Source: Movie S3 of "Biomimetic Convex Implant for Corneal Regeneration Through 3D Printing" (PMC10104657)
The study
The authors 3D-print flat and dome-shaped corneal implants from gelatin methacrylate and collagen, grow rabbit corneal epithelial cells on them, and ask how cells respond to the surface slope. The dome is divided into four regions, from Part I (the top, mild slope) to Part IV (the steepest).

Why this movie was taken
It is one of a pair showing nuclei, one on a flat implant and one on Part IV; by its number this should be Part IV, but the file has no label and the numbering is not fully certain. Blue is DAPI, which stains DNA; the authors use its intensity as a measure of chromatin condensation. Single panel; the red boxes are not explained. Cells for DAPI imaging were cultured for 5 days, fixed, and imaged by confocal in 1 µm z-steps, so the frames are probably successive focal planes rather than time points, but the paper does not say. No clock or scale bar is shown.

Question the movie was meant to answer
What are the shape, position and DAPI signal of the nuclei on this surface, and how do they differ from frame to frame?

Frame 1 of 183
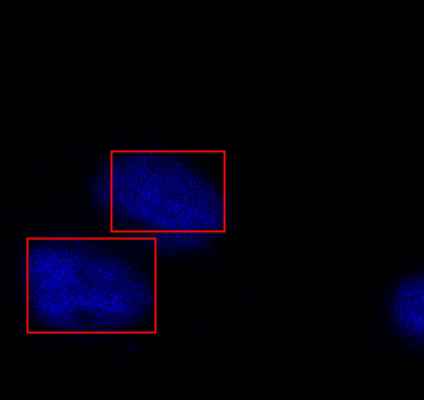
These are nuclei of rabbit corneal epithelial cells, fixed after five days on a gelatin methacrylate-collagen implant, probably on its steepest region. DAPI binds their DNA, so its intensity follows how much DNA is packed into each imaged volume. In other adherent cells, integrins, actin and the LINC complex carry force from the substrate to the lamina, and a nucleus pressed or stretched by this cytoskeleton can change shape and chromatin packing. The experiment asks whether surface slope acts this way. The cells are fixed, so differences between frames should reflect depth, if this is a focal series, rather than living movement.

Here, two neighbouring nuclei are broad ovals, the upper one elongated obliquely, while a third lies well apart and is cut off by the field edge. The upper nucleus has weak, fairly even DAPI signal; the lower is patchier, stronger at one end and along its lower side, with a small dim notch there that could be a fold, a nucleolus or uneven sectioning. All have soft borders, so this plane probably grazes their tops or bottoms, and the dimness cannot yet be read as loosened chromatin. Cell outlines are unstained, so the gap does not show whether the epithelium is continuous.

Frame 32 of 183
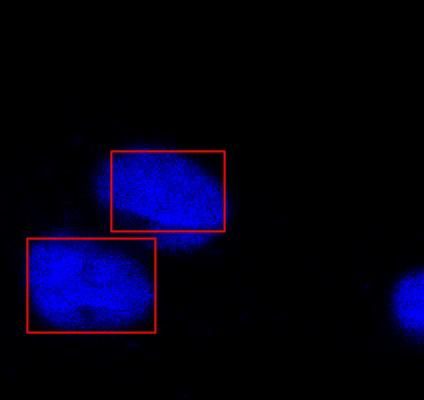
The optical section has probably moved from the nuclear surface into the chromatin-filled interior. All three nuclei show much stronger DAPI signal and firmer borders, while their positions barely change and the two complete outlines widen only a little. Since the cells are fixed, this shared rise is better read as more DNA in the imaged plane than as chromatin condensing. The first section was held unchanged until frame 31 and frame 32 is the next distinct one, so the nuclei have been sampled at only two depths so far, possibly 1 µm apart.

The upper nucleus now shows a sharp, strongly stained lower flank with a weaker lobe beyond it, perhaps a crease in its envelope or a part lying at another height. Actin cap fibres press such grooves into mesenchymal stem cell nuclei on convex surfaces (PMC5323878), but actin is unstained here. The lower nucleus keeps its dim notch, making uneven sectioning less likely; a nucleolus, where DNA is sparse, or an envelope fold remains possible. A second weaker zone separates its strongly stained end from the rest. Neither feature can yet be tied to the slope.

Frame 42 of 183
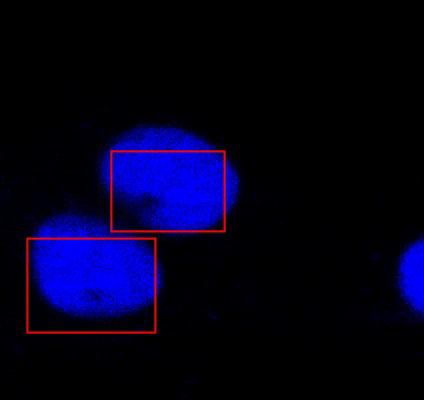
The optical section has probably moved further into the chromatin-filled middle of all three nuclei. Their DAPI signal strengthens again and their edges firm, which in fixed cells means more DNA in the plane rather than condensation. The previous section was held through frame 41, so this is the next depth sampled, not a gradual change.

The upper nucleus now joins its weaker lower lobe to the main body, favouring one nucleus with parts at different heights. An indentation persists on its flank facing the neighbour, possibly an envelope fold. The lower nucleus fills the weaker zone near its end but keeps a smaller, fainter notch, so a nucleolus or shallow fold remains possible.

All three nuclei shift in the same general direction, the two neighbours by about one-seventh of a nuclear length and the isolated one farthest. Nuclei tilted along a slope would shift with depth, but background specks near the neighbours move by nearly the same amount, and a speck beside the isolated nucleus makes a similarly long move. Specimen drift with slight rotation therefore probably explains most of the shift, and fixed cells cannot migrate. Signal in much of the interior is approaching saturation, which begins to mask chromatin differences.

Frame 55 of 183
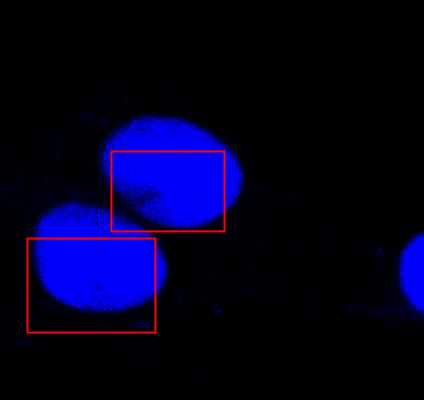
The optical section has probably neared the widest, most DNA-rich part of the two neighbouring nuclei. DAPI now saturates most of each interior, their borders are firmer and their outlines slightly larger. In fixed cells this again means more DNA in the plane, and clipping hides any chromatin texture or condensation difference between them.

The upper nucleus keeps the indentation facing its neighbour, but weak signal now fills much of it. A groove in one surface that becomes shallower with depth would do this, perhaps where the envelope is pressed in, though nothing shows what presses it. The lower nucleus has almost lost its notch, so a shallow surface fold fits better, although saturation could mask a nucleolus.

Several background specks shift with the nuclei by a similar amount and direction. This strengthens specimen or stage drift over tilted nuclei as the main cause, so the displacement is weak evidence of slope.

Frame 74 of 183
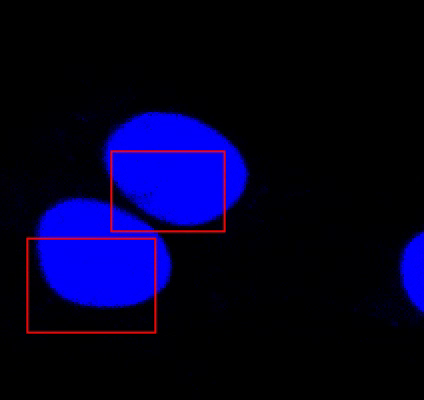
The section has probably reached the middle of the two neighbouring nuclei, where chromatin fills them from edge to edge. The DAPI borders are sharp almost all round, and both outlines are smooth ovals, the upper one only slightly larger than before. This slow growth suggests the widest plane is near. With the interiors fully saturated, neither nucleus can be called more condensed than the other.

The upper nucleus has lost its indentation, which filled progressively and left only faint dim spots near the flank. This supports a groove confined to one surface rather than a cleft through the nucleus, although saturation may hide its deepest part.

The two nuclei now show distinct facing flanks, nearly parallel and separated by a narrow DNA-free gap. They may belong to tightly packed neighbouring cells or one binucleate cell; unstained membranes leave this open.

The lower nucleus shifts slightly with little change in size, the isolated one less. Simple sideways drift would move both equally, but drift with rotation, which fits the earlier displacement, need not, so this difference does not require tilt. Tilt or uneven rounding may still contribute.

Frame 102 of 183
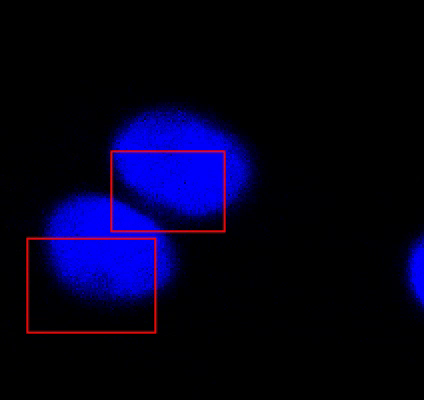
The optical section has probably passed the nuclear midplane and is approaching the opposite surface, so less chromatin lies in focus. After little change at first, DAPI signal drops below saturation in both neighbouring nuclei and their borders become broad and soft. In fixed cells, this shared fading fits depth better than chromatin loosening.

The fading is uneven. The lower nucleus dims most along its lower side but keeps a firmer edge toward its neighbour, suggesting a steeper wall there and a gentler curve on the far side. Crowding could flatten facing walls, though tilt would also give such asymmetry. The upper nucleus dims along its upper border and part of its facing flank, widening the gap. Its groove does not reappear, supporting a one-sided indentation.

Both neighbours shift together, while the isolated nucleus mainly recedes and narrows. Drift plus differing curvature or tilt fits this; slope alone is not established.

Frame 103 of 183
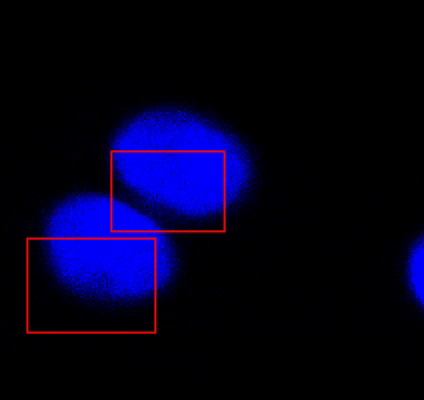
The nuclei did not visibly change over this single frame: all three keep the same position, outline and DAPI distribution, and even the fine grain inside the two neighbours repeats almost pixel for pixel. Fresh scans of a new plane would carry new detector noise, so this is probably the same optical section held or re-encoded, and it says nothing about chromatin or nuclear shape at another depth.

The held view does refine the previous note. The centres of both neighbouring nuclei still look close to saturated, and only their margins and the lower side of the lower nucleus have clearly faded. Chromatin therefore still fills the section through their middles while their rounded edges are leaving it, as expected just past the midplane. The lower nucleus keeps its firmer wall toward its neighbour, but whether crowding, tilt or slope shapes that wall remains open.

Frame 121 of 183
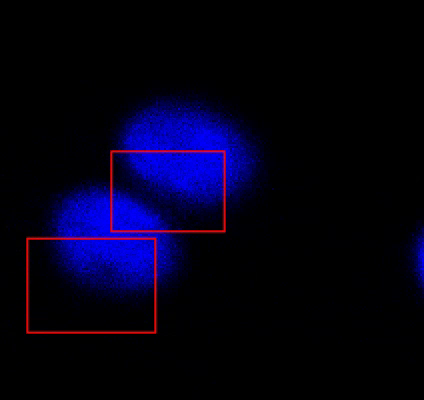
The optical section has probably left the nuclear midplane and now cuts toward the far surface of all three nuclei, so less DNA lies in focus. DAPI falls across both neighbours and their borders blur; the half-brightness outlines shrink by nearly a fifth, yet the faint outer footprint hardly shrinks. A flattened nuclear cap would fade this way, but so would out-of-focus light. In fixed cells, neither means chromatin has loosened.

With saturation relieved, the lower nucleus stays strongest along the flank facing its neighbour, and its opposite side shows a weak recess between two brighter lobes. This recess lies closer to the nuclear margin than the early notch and somewhat to one side of it; the old notch site is now nearly filled, while the recess site was filled in the early sections. They are therefore probably two separate features on opposite faces, each a fold, an uneven surface or a DNA-poor body, although a slanting furrow hidden by mid-depth saturation is not excluded. The upper nucleus keeps an oblique band of stronger signal and a separate bright patch, either thicker regions or denser chromatin.

Both neighbours shift together by about one-twelfth of a nuclear length, and the isolated nucleus recedes the same way. The direction matches the earlier drift, but no background speck stays bright enough to follow here, so drift and tilt cannot be separated.

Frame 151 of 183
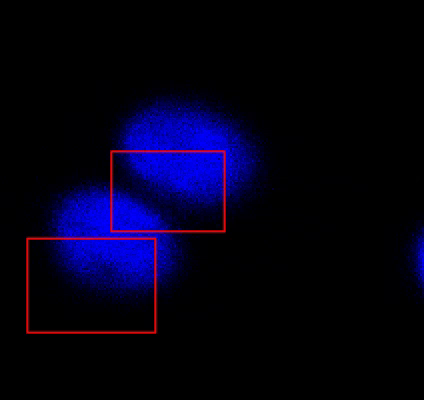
The nuclei did not visibly change over these thirty frames. All three keep their positions, soft borders and DAPI distribution, and the fine grain inside the two neighbours repeats, so this is one optical section held on screen. It adds no new depth and shows no change in chromatin packing. So far the movie contains ten distinct sections, each held for about eight to thirty frames. At the 1 µm step used in the study they would span about 9 µm, which would fit nuclei several micrometres thick, blurred above and below by out-of-focus light.

The lower nucleus still shows the weak recess between two brighter lobes, and the upper nucleus its oblique band and bright patch, but a repeated image cannot confirm that these are real structures. A nucleolus, a furrow or uneven thickness all remain possible for the recess. The uneven holding times do not undermine the earlier reading of the widest plane: counted section by section, both neighbours grew by ever smaller steps before shrinking again, as a rounded nucleus would when cut through its middle.

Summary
In adherent cells, forces from the substrate can reach the nucleus through integrins, actin and the LINC complex, flattening it and altering chromatin packing. This movie shows only DAPI-stained DNA in three fixed rabbit corneal epithelial nuclei, as ten distinct images, probably focal planes, held over 183 frames.

At frame 1, all three nuclei are dim and soft-edged, as expected where a section grazes their surface. By frames 32–55, DAPI strengthens and borders firm as more chromatin enters focus. At frame 74, the two neighbours are smooth, saturated ovals, probably near mid-height, and the upper nucleus's indentation has filled. By frames 102–103, their margins soften, and by frame 121 DAPI falls further as the section nears the opposite surface. One section is held from frame 121 on.

Throughout, all three shift in one general direction. Fixed nuclei cannot migrate. Background specks make the large early shifts too (frames 32–55), so specimen drift with some rotation is the main cause there; later, leaning nuclei or tilted imaging may contribute.

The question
The movie answers partly. The two complete nuclei are oval, closely paired and clearest around frames 74–88; the third is cut by the field edge, so its shape is unknown. DAPI rises from frame 1 to 74 and falls by frames 103–151, while the two complete nuclei shift by about 35–43% of a nuclear length overall. This most likely records depth and drift, not changing chromatin.

The supplement lists this movie as Part IV and Movie 2 as its flat partner. In the flat stack the boxed nuclei stay nearly in place and their DAPI is dimmer and unsaturated. Neither movie gives a scale or shared gain, and saturation hides the mid-plane signal here, so the pair does not show whether slope alters chromatin. The boxes stay fixed while the nuclei shift out of them, so intensity measured inside them would mix chromatin signal with displacement.

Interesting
1. The three nuclei brighten and fade nearly together, although a steep surface should bring nuclei at different heights into focus at different planes. In the flat stack, by contrast, some nuclei peak in early planes and one in the last. These three may lie along one contour, or the local surface may be nearly level in the image. Moderate confidence in the synchrony, low in its cause. Test: xz reconstruction with the implant surface labelled.

2. The neighbours have nearly parallel facing flanks (frame 74), and a gap persists to frame 151. They could be crowded neighbours, recent daughter cells or one binucleate cell. The pairing is clear, its origin uncertain. Test: stain membranes or ZO-1, and follow live divisions.

3. The upper nucleus is indented at frame 42 but not at 74, suggesting a one-sided groove. On convex surfaces, actin cap fibres press grooves into mesenchymal stem cell nuclei that stay smooth on flat ones (PMC5323878); whether that happens here is a guess. The lower nucleus has a notch early and a recess late at a slightly different place, probably separate features on opposite faces; either could be a fold or a DNA-poor body. Moderate confidence for the groove, low for the recess. Test: lamin, fibrillarin and actin staining, unsaturated, with and without actomyosin inhibition before fixation.

